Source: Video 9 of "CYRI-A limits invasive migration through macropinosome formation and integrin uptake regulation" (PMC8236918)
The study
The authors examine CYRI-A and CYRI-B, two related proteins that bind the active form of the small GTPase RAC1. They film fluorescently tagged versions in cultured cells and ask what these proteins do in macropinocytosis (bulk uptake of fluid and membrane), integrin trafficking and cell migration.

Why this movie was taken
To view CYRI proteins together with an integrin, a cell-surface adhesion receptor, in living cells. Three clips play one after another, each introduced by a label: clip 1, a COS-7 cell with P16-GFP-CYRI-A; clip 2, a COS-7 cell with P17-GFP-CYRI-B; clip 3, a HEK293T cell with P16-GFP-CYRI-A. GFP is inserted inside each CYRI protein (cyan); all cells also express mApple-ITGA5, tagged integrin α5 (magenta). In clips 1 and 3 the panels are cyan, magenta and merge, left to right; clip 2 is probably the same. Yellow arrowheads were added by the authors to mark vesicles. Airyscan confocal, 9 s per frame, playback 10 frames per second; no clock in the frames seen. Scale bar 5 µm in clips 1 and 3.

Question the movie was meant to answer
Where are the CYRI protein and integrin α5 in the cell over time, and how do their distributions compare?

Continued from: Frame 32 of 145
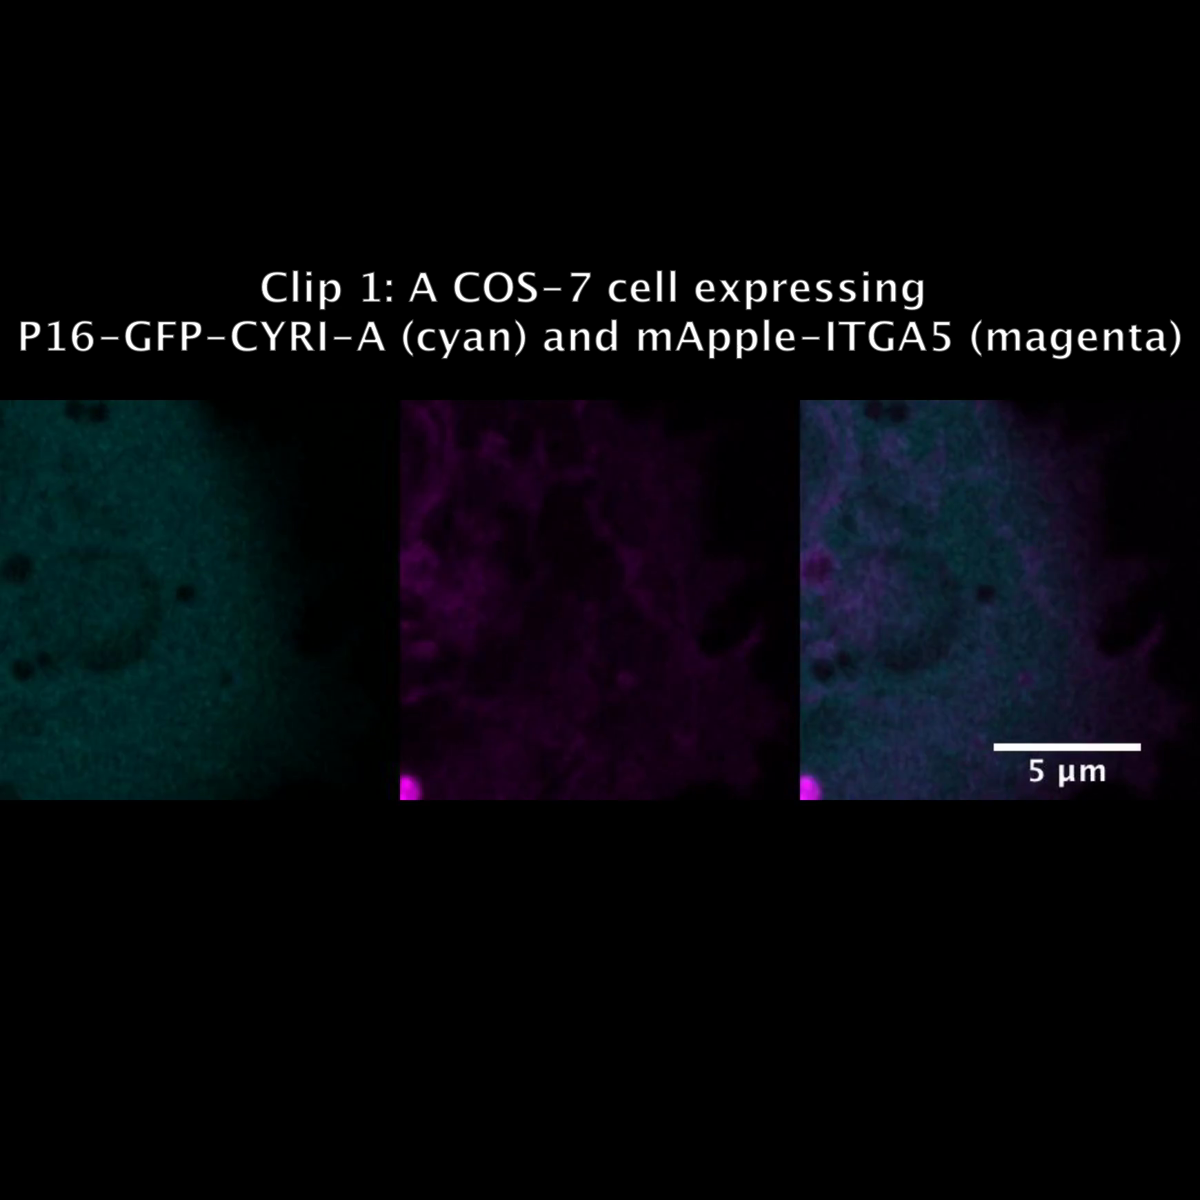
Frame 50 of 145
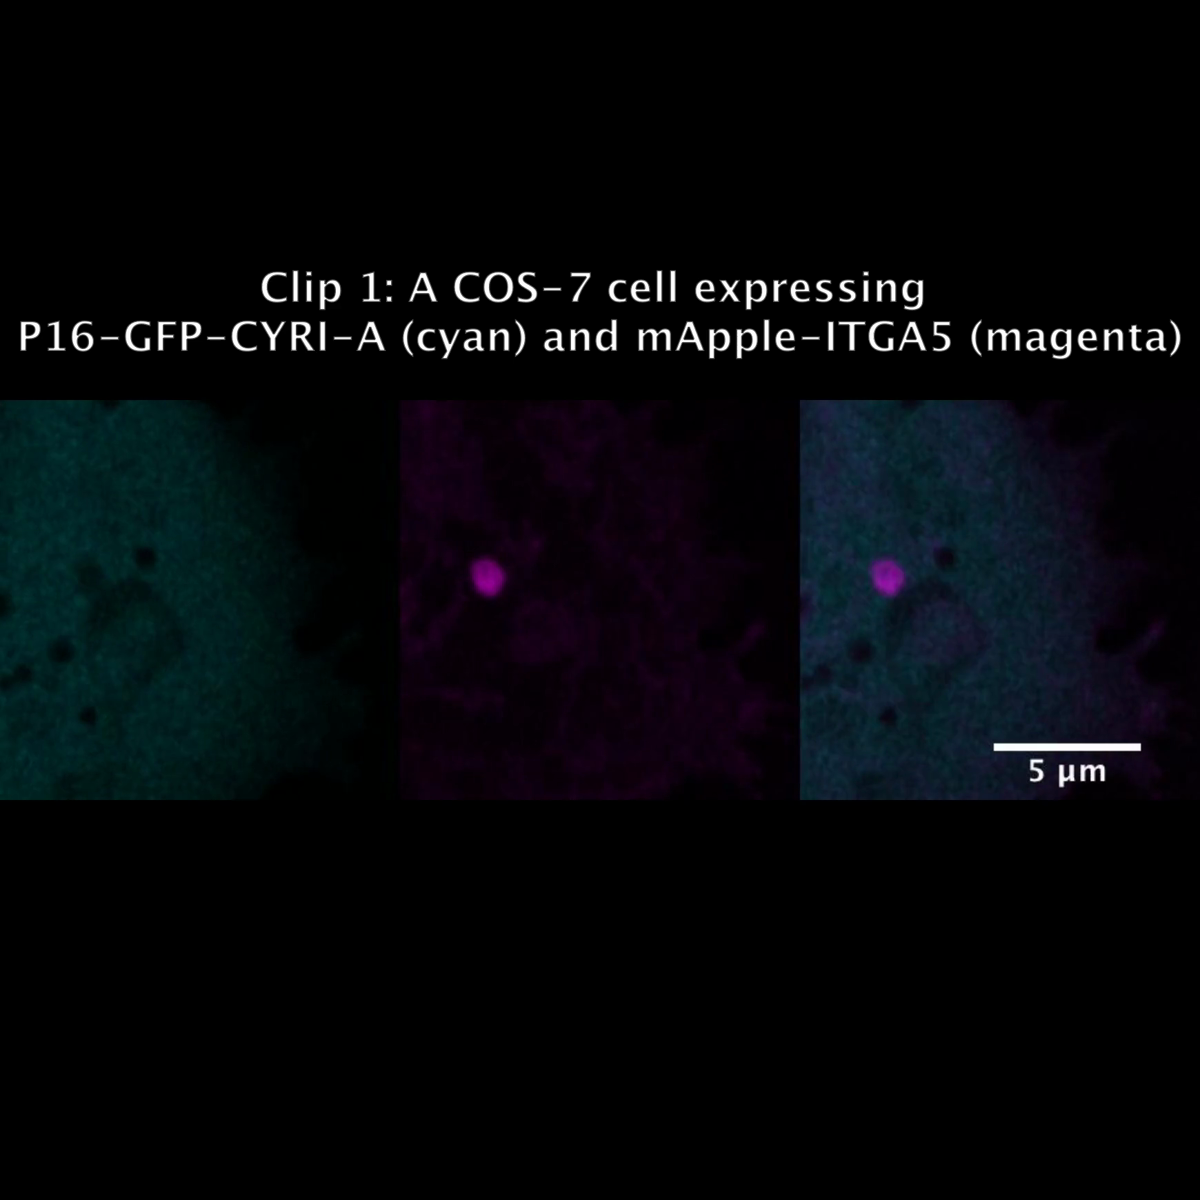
The cell stays in its quiet phase, but its endosomal system now brings a compartment packed with integrin α5 into view. A body about 1 µm wide reaches the edge of the view at about 100 s and probably is the one beside a vesicle 9 s later, which would mean a jump of nearly 3 µm, a speed of about 0.3 µm/s that suits motor-driven transport. It then moves about 2 µm over 27 s and shuttles back and forth by up to 1 µm. Signal fills it rather than tracing a rim, so it is probably a late endosome or lysosome holding integrin, or its protease-resistant mApple tag, on inner membranes or in the lumen. Cytosolic CYRI-A is about a third lower there, so it is excluded rather than recruited. Its origin is unknown: similar bright objects crossed the edge of the view earlier, but none can be followed to it.

The neighbouring vesicle, about 1.2 µm wide, keeps an integrin rim two to three times the cell's average in the frames where it is in focus; the rim dims only in step with the whole cell, and never gains CYRI-A. The margin remains spiky with no CYRI-A-rich ruffle, so integrin traffic continues here without visible CYRI-A recruitment, consistent with CYRI-A acting mainly during uptake.

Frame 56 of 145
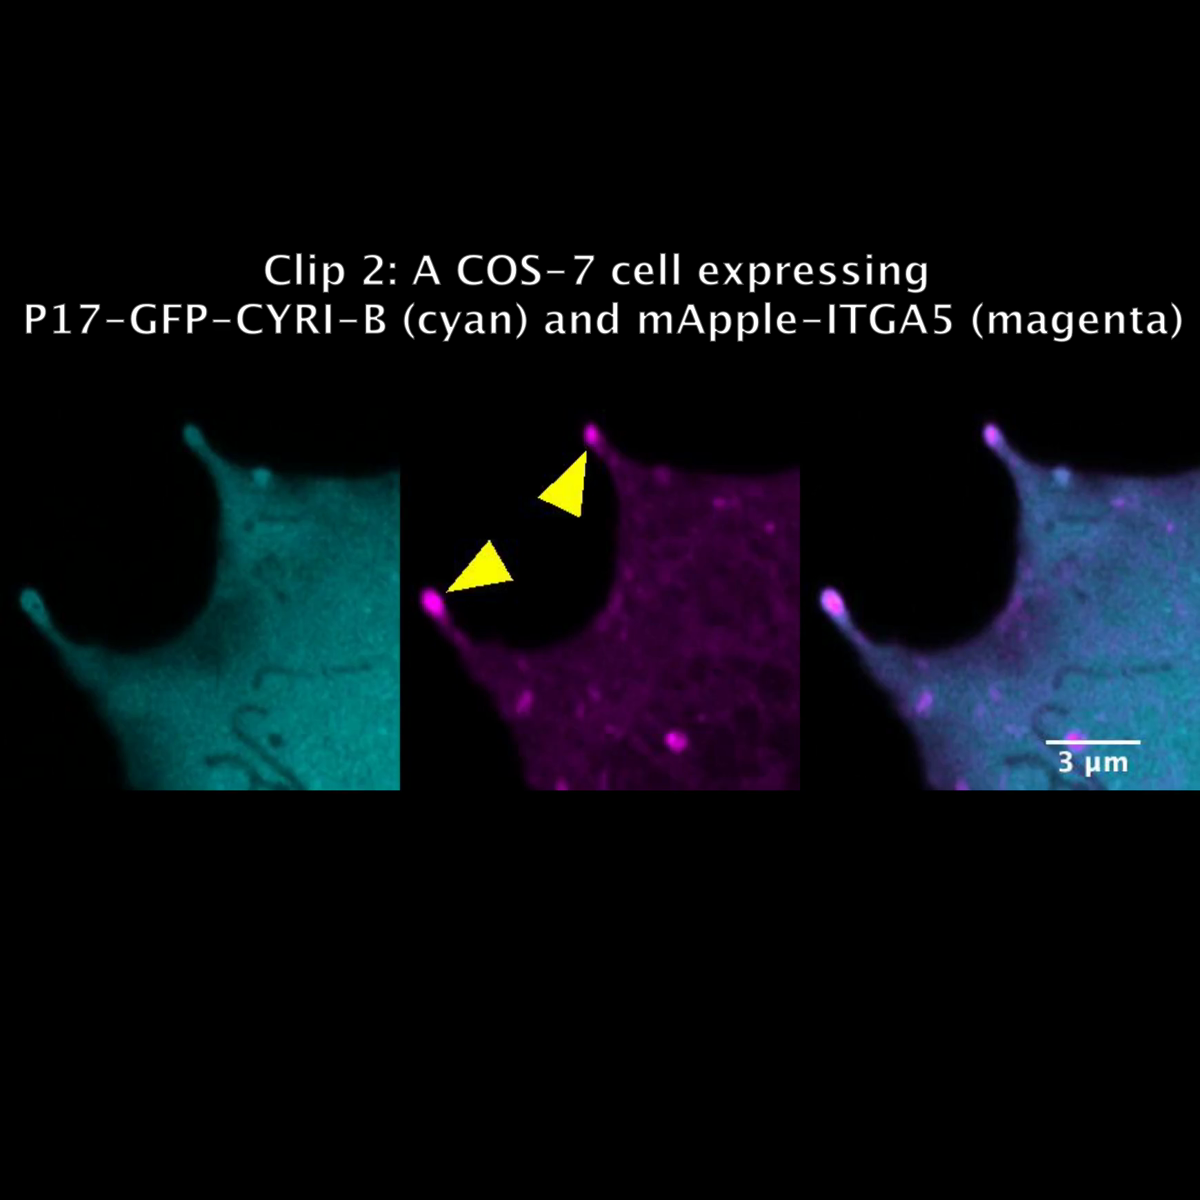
This is a different COS-7 cell, now expressing CYRI-B, so nothing here continues from the previous cell. It holds a smooth, inward-curving edge between two slender projections, a shape typical of contractile cortex pulled between anchored points, although adhesion is not labelled. Integrin α5 is concentrated in the swollen projection tips, each under 1 µm wide and marked by the authors as vesicles. CYRI-B is present there too, and at the lower tip it seems to surround a darker core where integrin is bright. This suggests a small vesicle or membrane fold, perhaps captured as the tip internalises membrane, but one frame cannot separate that from an adhesive tip.

Most CYRI-B is cytosolic, excluded from wormlike organelles that are probably mitochondria. A small spot at the outer margin is raised in both proteins by a similar factor, about 1.7-fold over its surroundings, so it is probably folded membrane carrying both. Several integrin-bright spots deeper inside, probably endosomes, lack CYRI-B enrichment. Overlap is therefore partial, as with CYRI-A.

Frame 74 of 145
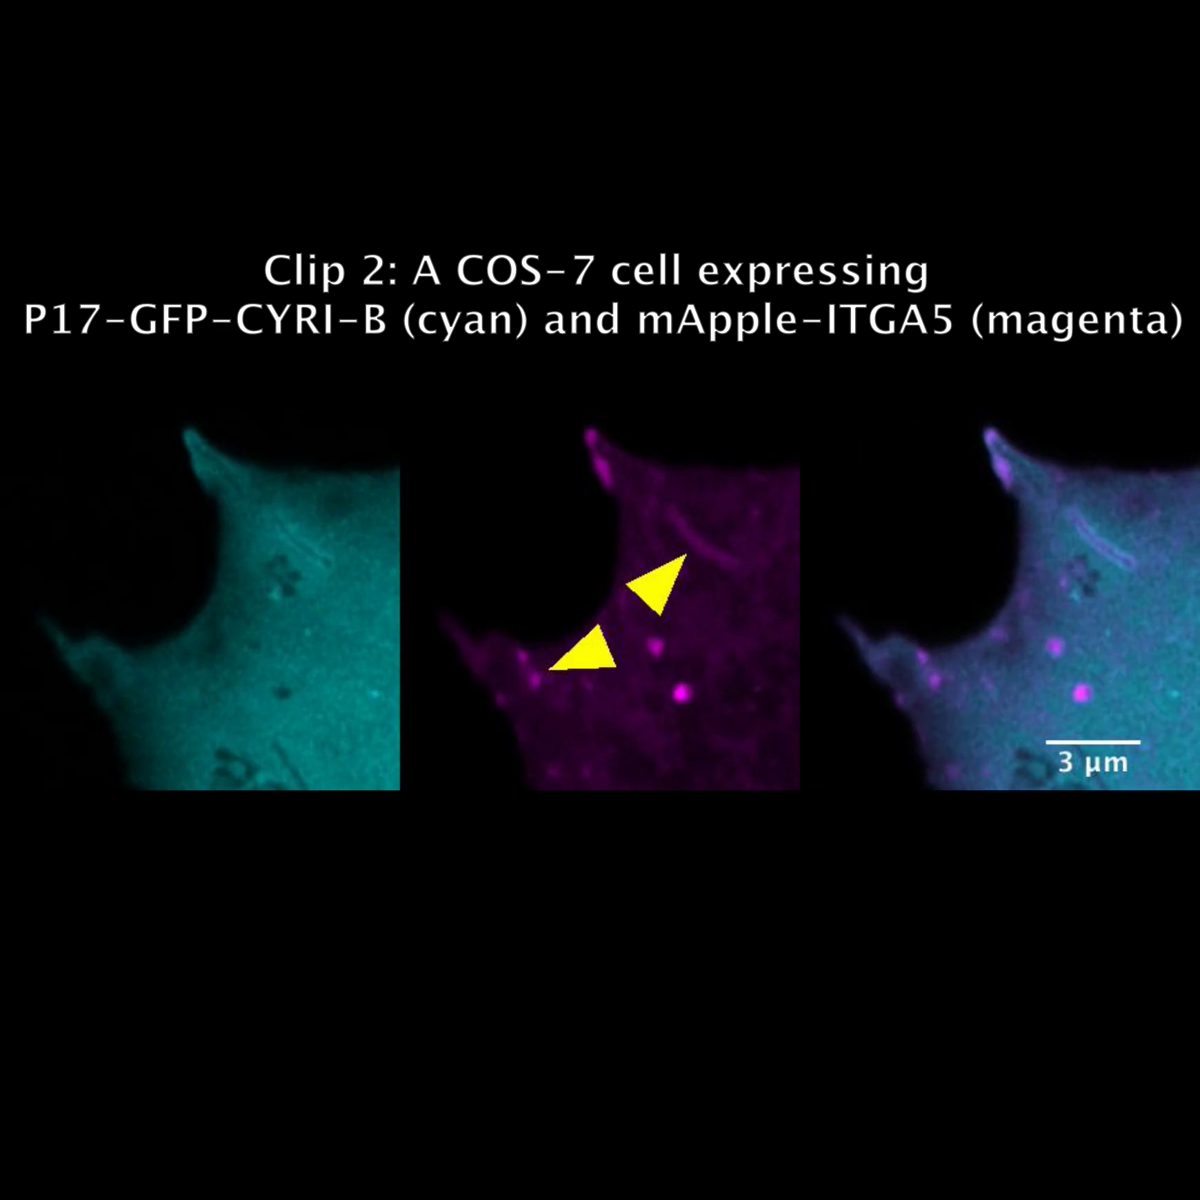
The cell is drawing integrin α5-rich membrane out of its lower projection and into its body, with CYRI-B marking much of it on the way. The tip there swells with integrin inside a CYRI-B rim for about 90 s, then breaks into a row of beads by 108 s. These move to the base, and by 162 s only small, integrin-rich puncta with little CYRI-B remain there, while the emptied tip is a thin spike. This favours vesicle or membrane-fold uptake over a fixed adhesion, though fission is not resolved.

The upper tip curls into a hook by about 100 s. At 117 s a tubule 3–4 µm long lies behind it, complete in its first frame and separated from the tip by a gap. It may come from the tip, from elsewhere on the surface or from another focal plane; its formation was not captured. From 126 s CYRI-B forms two parallel lines along its sides with integrin between them, as expected if CYRI-B coats the cytosolic face of a tube too thin for its integrin walls to separate. It may still be open to the surface. The bright deeper endosomes lack CYRI-B enrichment, so CYRI-B prefers the tips and this tubule over those stores.

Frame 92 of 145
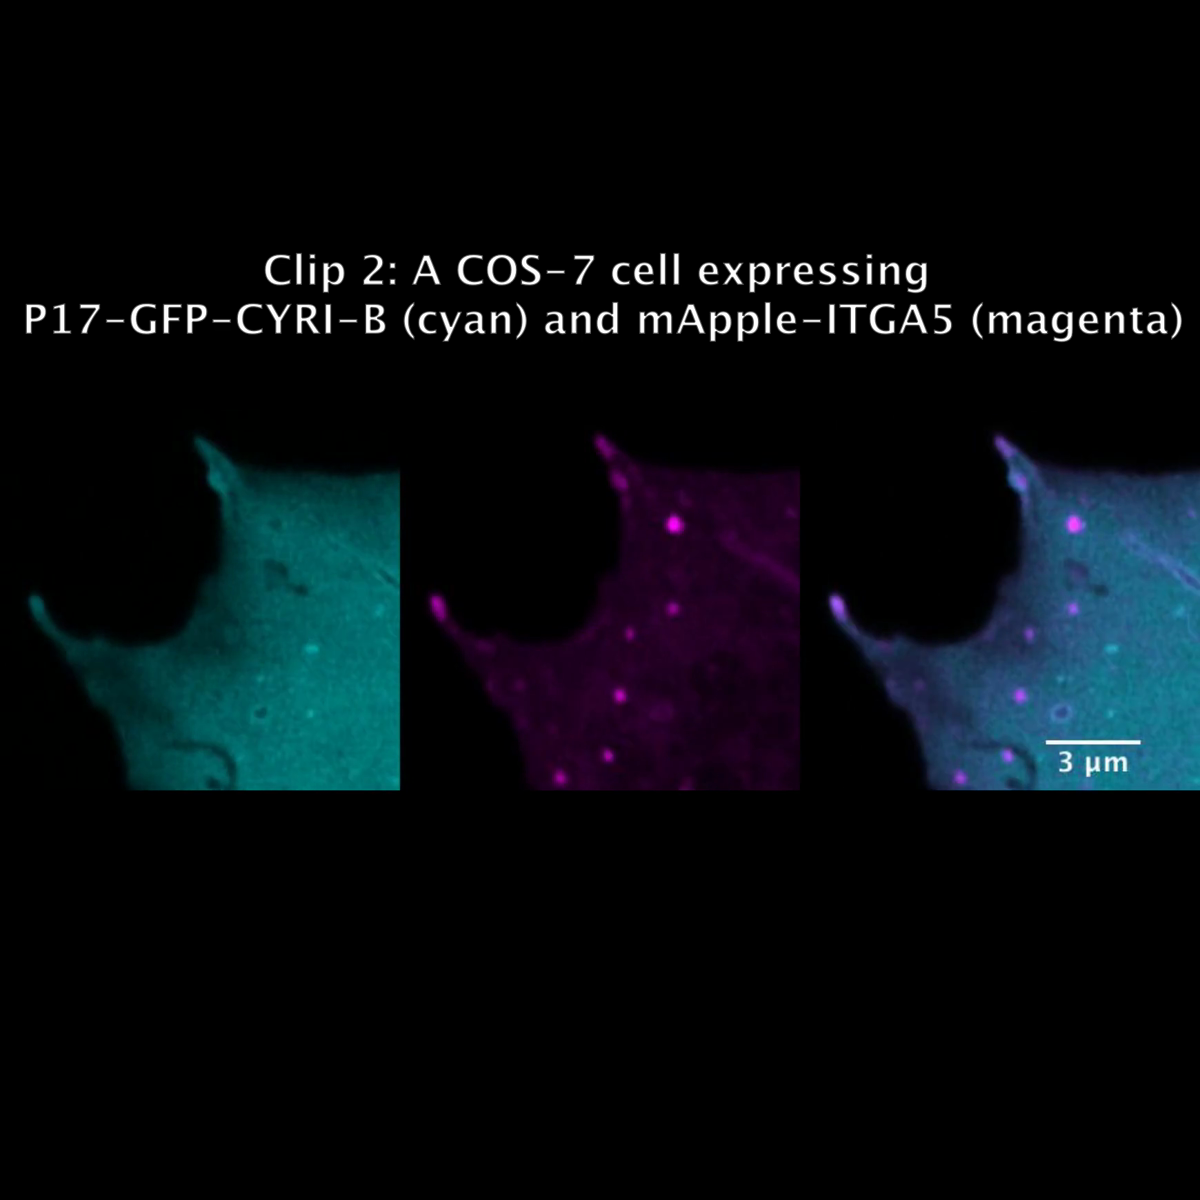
The cell keeps feeding integrin α5 and CYRI-B into membrane at both projections, while the tubule it formed earlier persists inside. Its near end drifts about 2 µm inward over the whole interval. Between 27 and 36 s it changes abruptly from a segment about 2 µm long to one of more than 4 µm that runs out of view, probably by tilting into the focal plane, though joining another tubule is possible. Paired CYRI-B lines still flank its integrin after 160 s. CYRI-B binding here therefore outlasts the CYRI-A coats of clip 1, perhaps because of the tubule's shape, retained active RAC1 or a surface connection. In macrophages, cups that fail to close can turn into long tubules (PMC8203412). Isoform may also matter, although CYRI-A coats tubules in another COS-7 cell of this study. A second tubule, carrying both proteins and marked by the authors, appears deeper in the cell for about 40 s.

The emptied lower tip refills with both proteins, dims, then refills again. The upper tip swells by 135 s with a CYRI-B rim around integrin, then thins within 27 s as beads appear at its base, suggesting repeated local uptake.

Compact integrin-rich endosomes still lack CYRI-B; one travels about 3.5 µm toward the upper projection, over 2 µm of it in a single 9 s step, as expected of motor transport, possibly recycling. Conversely, a small CYRI-B-rimmed vesicle carries little integrin.

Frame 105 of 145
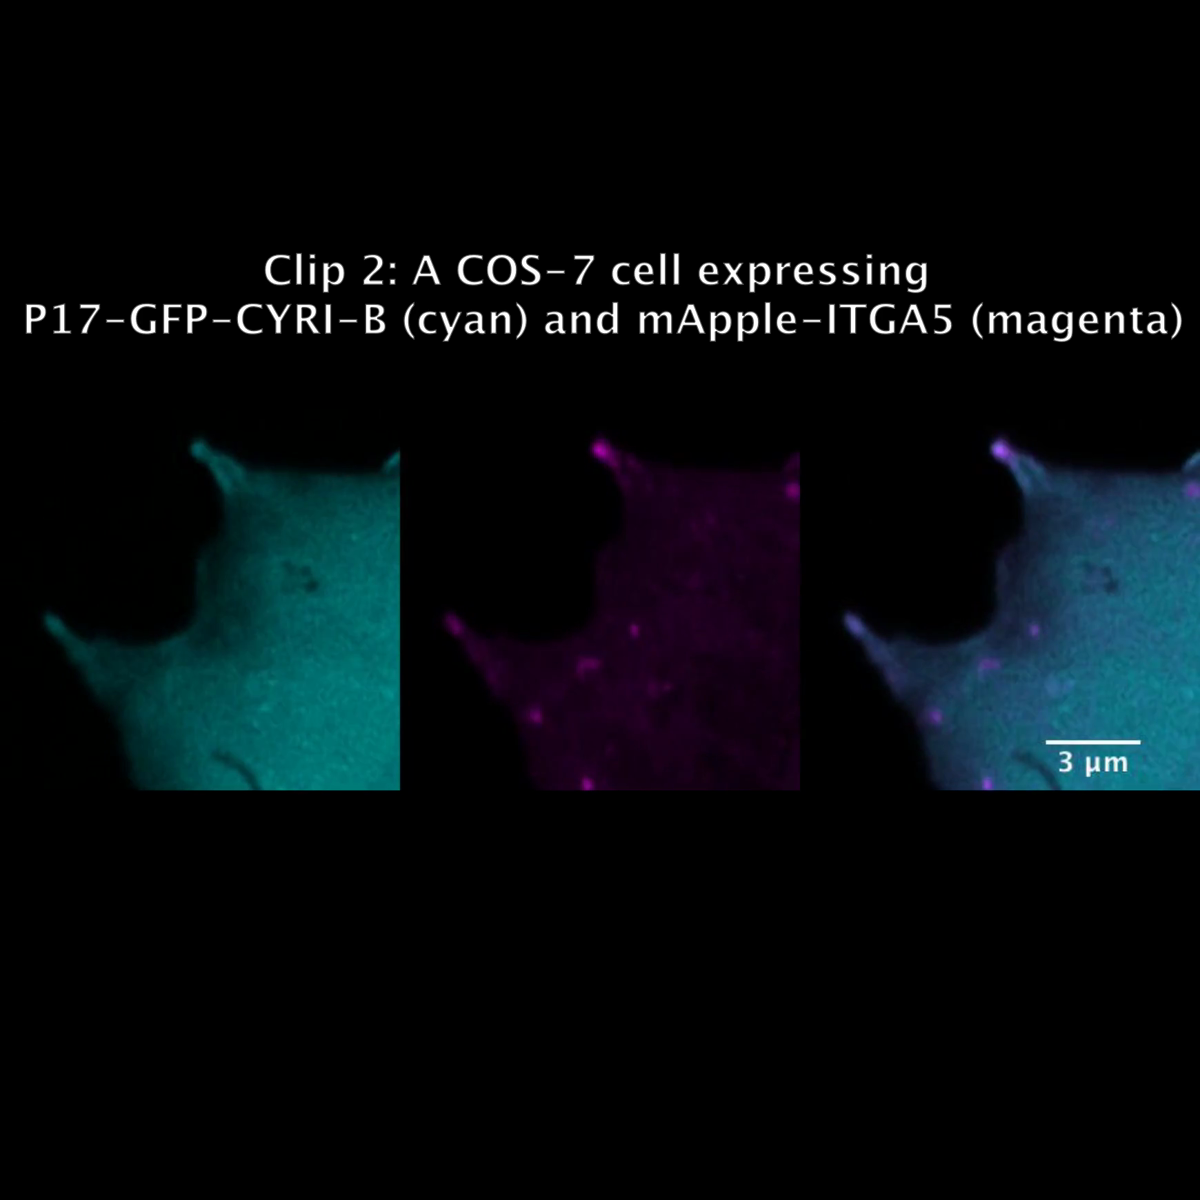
The cell forms another membrane compartment in its upper projection, this time with a lumen wide enough to resolve. Within 36 s of the tip swelling, CYRI-B outlines an elongated loop; this resolves by 81–99 s into a ring under 1 µm wide at the base, where integrin α5 also marks the rim. That favours a fluid-filled vesicle or infolding over an adhesive tip. By 117 s the ring is gone, leaving two CYRI-B-lined edges, so it may have reopened, collapsed or left focus. The lower projection fills with both proteins, then shortens and dims.

The long tubule widens at 36–54 s, when its lumen becomes a clear dark line in the cytosolic CYRI-B, with integrin still on it and faint CYRI-B still along its sides. By 63 s only a short integrin-marked piece remains without visible CYRI-B, and by 81 s that is gone too. Unlike the selective CYRI-A shedding in clip 1, the two signals end almost together, so the tubule has probably swollen and broken up, or moved out of focus.

A large integrin-rich endosome advances about 1.4 µm in steps to the upper projection's base, then disappears by 90 s; recycling is possible, but fusion is not shown. A small ruffle on the inward-curving edge has little enrichment of either protein, so CYRI-B does not mark every protrusion strongly.

